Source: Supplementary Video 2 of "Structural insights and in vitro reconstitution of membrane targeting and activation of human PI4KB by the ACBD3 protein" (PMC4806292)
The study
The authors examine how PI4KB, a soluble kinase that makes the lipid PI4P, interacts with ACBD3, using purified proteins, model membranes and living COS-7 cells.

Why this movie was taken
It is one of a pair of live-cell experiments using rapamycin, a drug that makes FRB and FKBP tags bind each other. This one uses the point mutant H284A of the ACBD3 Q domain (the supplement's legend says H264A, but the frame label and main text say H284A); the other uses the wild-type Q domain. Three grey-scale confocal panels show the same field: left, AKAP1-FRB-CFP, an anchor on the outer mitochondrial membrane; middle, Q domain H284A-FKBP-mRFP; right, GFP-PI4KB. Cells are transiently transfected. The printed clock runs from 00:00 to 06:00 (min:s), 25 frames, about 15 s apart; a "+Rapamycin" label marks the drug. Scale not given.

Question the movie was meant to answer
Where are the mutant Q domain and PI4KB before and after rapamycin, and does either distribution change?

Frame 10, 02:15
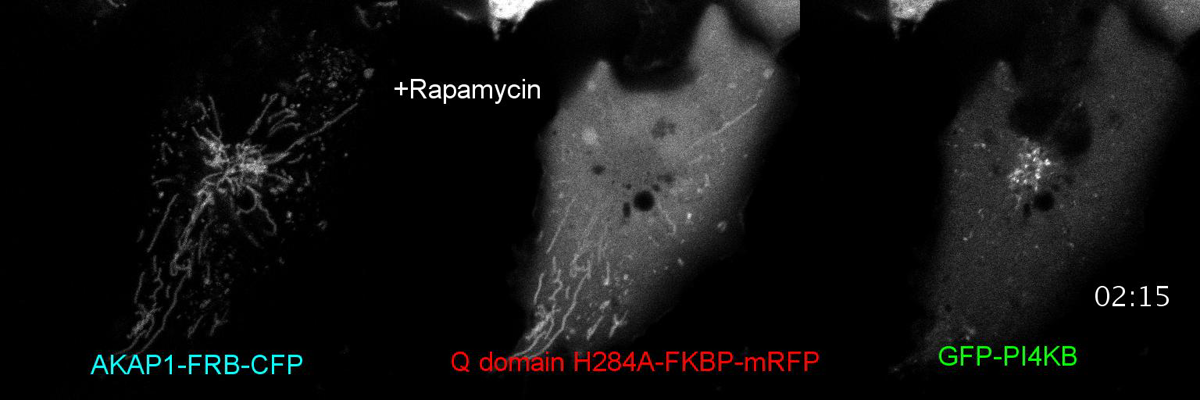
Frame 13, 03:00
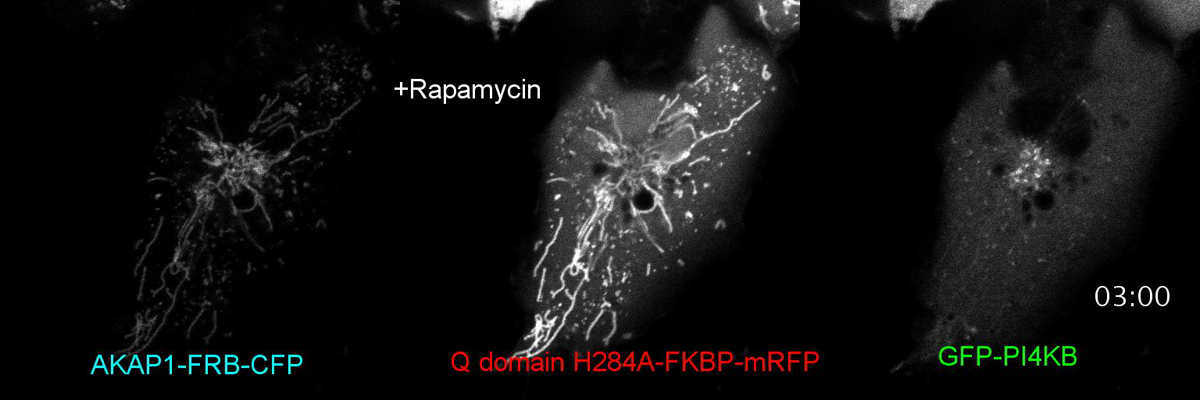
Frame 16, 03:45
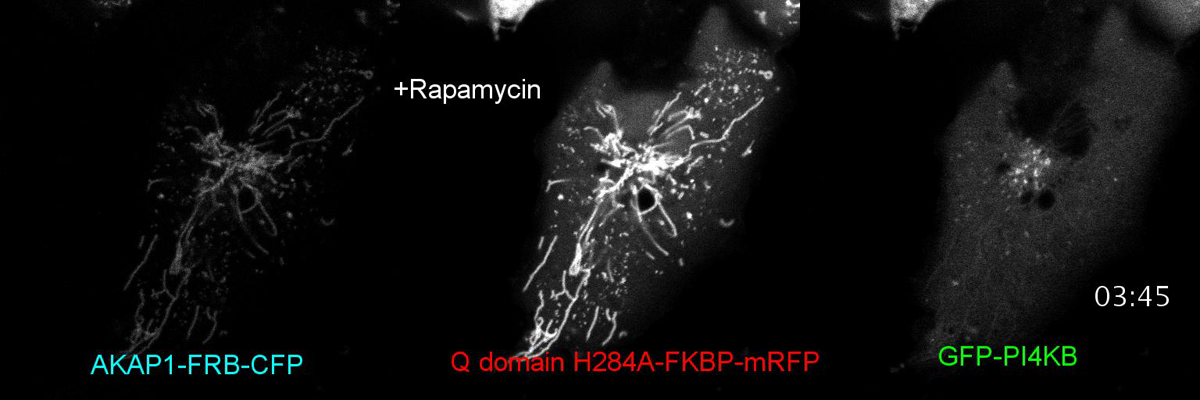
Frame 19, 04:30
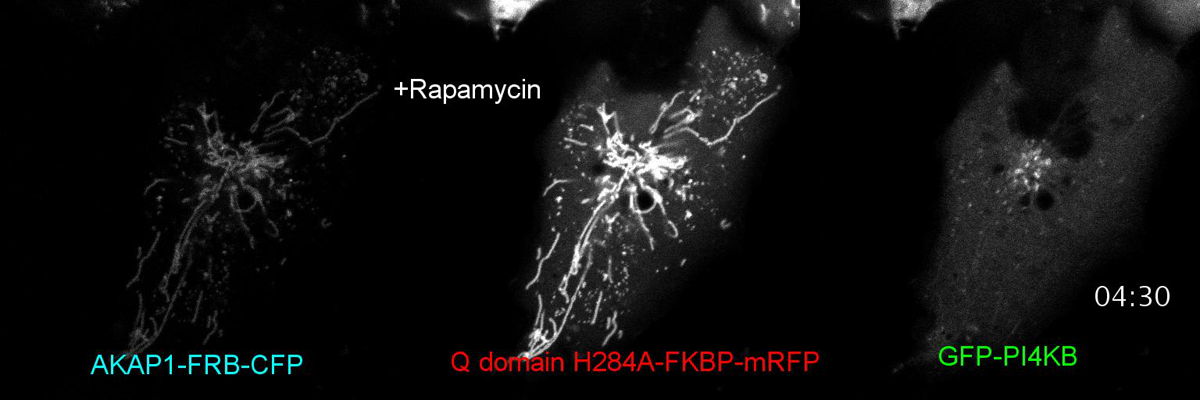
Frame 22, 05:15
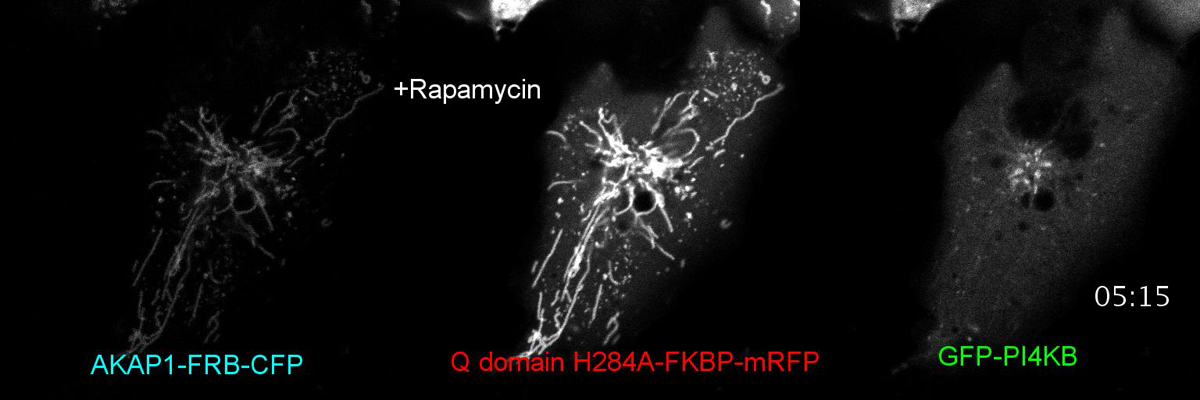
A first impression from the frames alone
The CFP anchor seems to dim as mRFP-tagged Q domain docks, then levels off: possible FRET rather than bleaching. In the frames, AKAP1-CFP looks about equally bright through the first nine frames. It fades mainly between about 02:15 and 03:45, while the Q domain loads, and then changes little to 06:00. This is judged by eye, without measurement. Simple photobleaching should start at the first exposure and decline smoothly. From established knowledge, rapamycin brings FRB and FKBP within nanometres, and mRFP can accept energy from CFP. Inference: part of the loss may be donor quenching, so the CFP panel would report the tethering reaction itself. If so, falling CFP does not measure falling anchor, which weakens its use as a density reference when explaining the late central loading. GFP-PI4KB held next to mRFP could also be partly quenched, so kinase recruitment might be underestimated in both this and the wild-type movie.

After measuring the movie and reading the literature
Mitochondrial anchor dims as its partner docks
In both cells filmed, the cyan signal of a mitochondrial anchor drops by roughly a fifth while a red-tagged partner docks on it after rapamycin; energy transfer between the two tags is the likeliest reason, but it was not tested.

The tests that would prove energy transfer (acceptor bleaching, CFP lifetime, no-mRFP or no-rapamycin controls) cannot be run on these files, and the local test that can be run supports it in only one of two cells. 

The dimming itself is real. In the mutant movie anchor CFP is flat for nine frames, falls over frames 10-16, and is flat again: an 18% network loss with no measurable slope on either side. Mitochondrial tiles settle near 0.85 of baseline, 22 of 24 falling. Steady photobleaching does not make that shape. The one other movie, with wild-type Q domain, repeats it in 29 of 29 tiles, with some slow bleaching added. 

The fall is timed to docking: in both cells Q-domain load explains 95-97% of the CFP course at a lag of zero to one frame. But drug addition also jolts the field at frame 9 in the mutant and frame 8 in the wild type, and an exponential from the jolt fits just as well. Whole-cell timing therefore cannot separate docking from a slow response to the addition. What argues against focus is that sharpness and Golgi GFP recover while CFP does not, and that GFP around the mitochondria falls only 4-6%. 

Energy transfer predicts that early-loading mitochondria dim first, and the Q domain does load from the periphery inwards. The wild-type cell follows this order (slope -0.197, 95% -0.322 to -0.053), though not significantly once slow refocusing is allowed. The mutant cell does not decide (-0.071, -0.279 to 0.146), and its central mitochondria appear to dim ahead of their own loading. Other versions of the test were null or of the wrong sign, and dimming did not scale with load. 

The size fits: a published CFP-linker-mRFP1 fusion transfers with efficiency 0.16, and the CFP here is mCerulean. I give quenching about 60% as the main cause, with a response to the addition, optical or chemical, at about 30%. Quenching of GFP-PI4KB finds no support. 

The paper does not mention or plot the dimming in the passages read, and Figure 3E shows CFP about equally bright before and after. My searches found no report for this anchor, but the effect would be expected of this tag pair. The practical lesson, for these two movies, is not to read CFP after rapamycin as anchor density. The paper's conclusion, that the mutant reaches mitochondria without bringing PI4KB, is unaffected.

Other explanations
(1) Response to the drug addition, from a slow focus or stage resettling after the jolt: the jolt is real, frame 9 mutant and frame 8 wild type, and an exponential from it fits CFP as well as Q load does. Against: sharpness and Golgi GFP recover, CFP does not. About 18% as main cause. 
(2) Field-wide chemical effect of the addition (for example pH): would give a common time course in all mitochondria, as the mutant movie is compatible with. Against: no fall between the label (frame 5) and frame 9, and GFP, from established knowledge more acid-sensitive than mCerulean, falls only 4-6%. About 12%. 
(3) Photobleaching: contradicted as main cause by flat slopes on both sides in the mutant; contributes in the wild type (-0.4 to -0.9 %/frame). About 6%. 
(4) Anchor loss or redistribution: both mean and summed CFP fall, so in-plane redistribution is unlikely; loss within 90 s that then stops is improbable. About 4%. 
GFP-PI4KB quenching: not supported. GFP around mitochondria ends about 4% lower in the wild type, where kinase is recruited, and about 6% lower in the mutant, where it is not. Not excluded.

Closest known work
Nearest opened: PMC2271053 (passages): CFP-linker-mRFP1 E = 0.16, GFP-linker-mRFP E = 0.08. Same colour pair and similar size; differs as a single-chain construct measured by lifetime, not an inducible mitochondrial tether. 
PMC3844522 (opened at passages): rapamycin recruits Venus-FKBP-Inp54p to membrane FRB-CFP; same tool; anchor localization said to remain constant; no donor dimming in the passages read. 
PMC3641059 (not opened; title and abstract opening): FKBP-FRB anchoring as an interaction test. 
What is left as new: only the unreported dimming of this AKAP1-FRB-CFP anchor in two cells. Energy transfer on FRB/FKBP dimerization is established knowledge.

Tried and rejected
Per-tile half-times: mutant rho 0.62 (p 0.004) on mean intensity but 0.28 (p 0.26) on summed; wild type about 0 on both; distorted by the jolt frame, not relied on. Own-Q against shuffled-Q fits: own Q no better in either movie (p 0.81 and 0.98 mutant; 0.38 and 0.12 wild type), and one movie-average Q curve fitted tiles better than their own Q. Post-jolt regression on raw Q: mutant +0.022 (p 0.73; with smaller tiles +0.043, p 0.92); wild type -0.124 (p 0.0015) summed, -0.062 (p 0.036) mean, -0.019 (p 0.26) mean with smaller tiles; positive (+0.07 to +0.19) in both once a distance-time trend is added; focus noise shared by Q and CFP biases it upward. Replaced by smooth Q fits. Adding a -0.2 local effect shifts that slope by -0.20, as linearity requires; the wide bootstrap intervals show the mutant test is weak. Dimming against load: not significant, wrong sign in mutant. Neighbours: the wild-type neighbour lost about 14% CFP and also loaded some Q domain; the bright top-left cell in the mutant field showed no CFP loss, but it is cut by the edge and its Q loading could not be judged; the top-right one lost about 25% but is noisy.

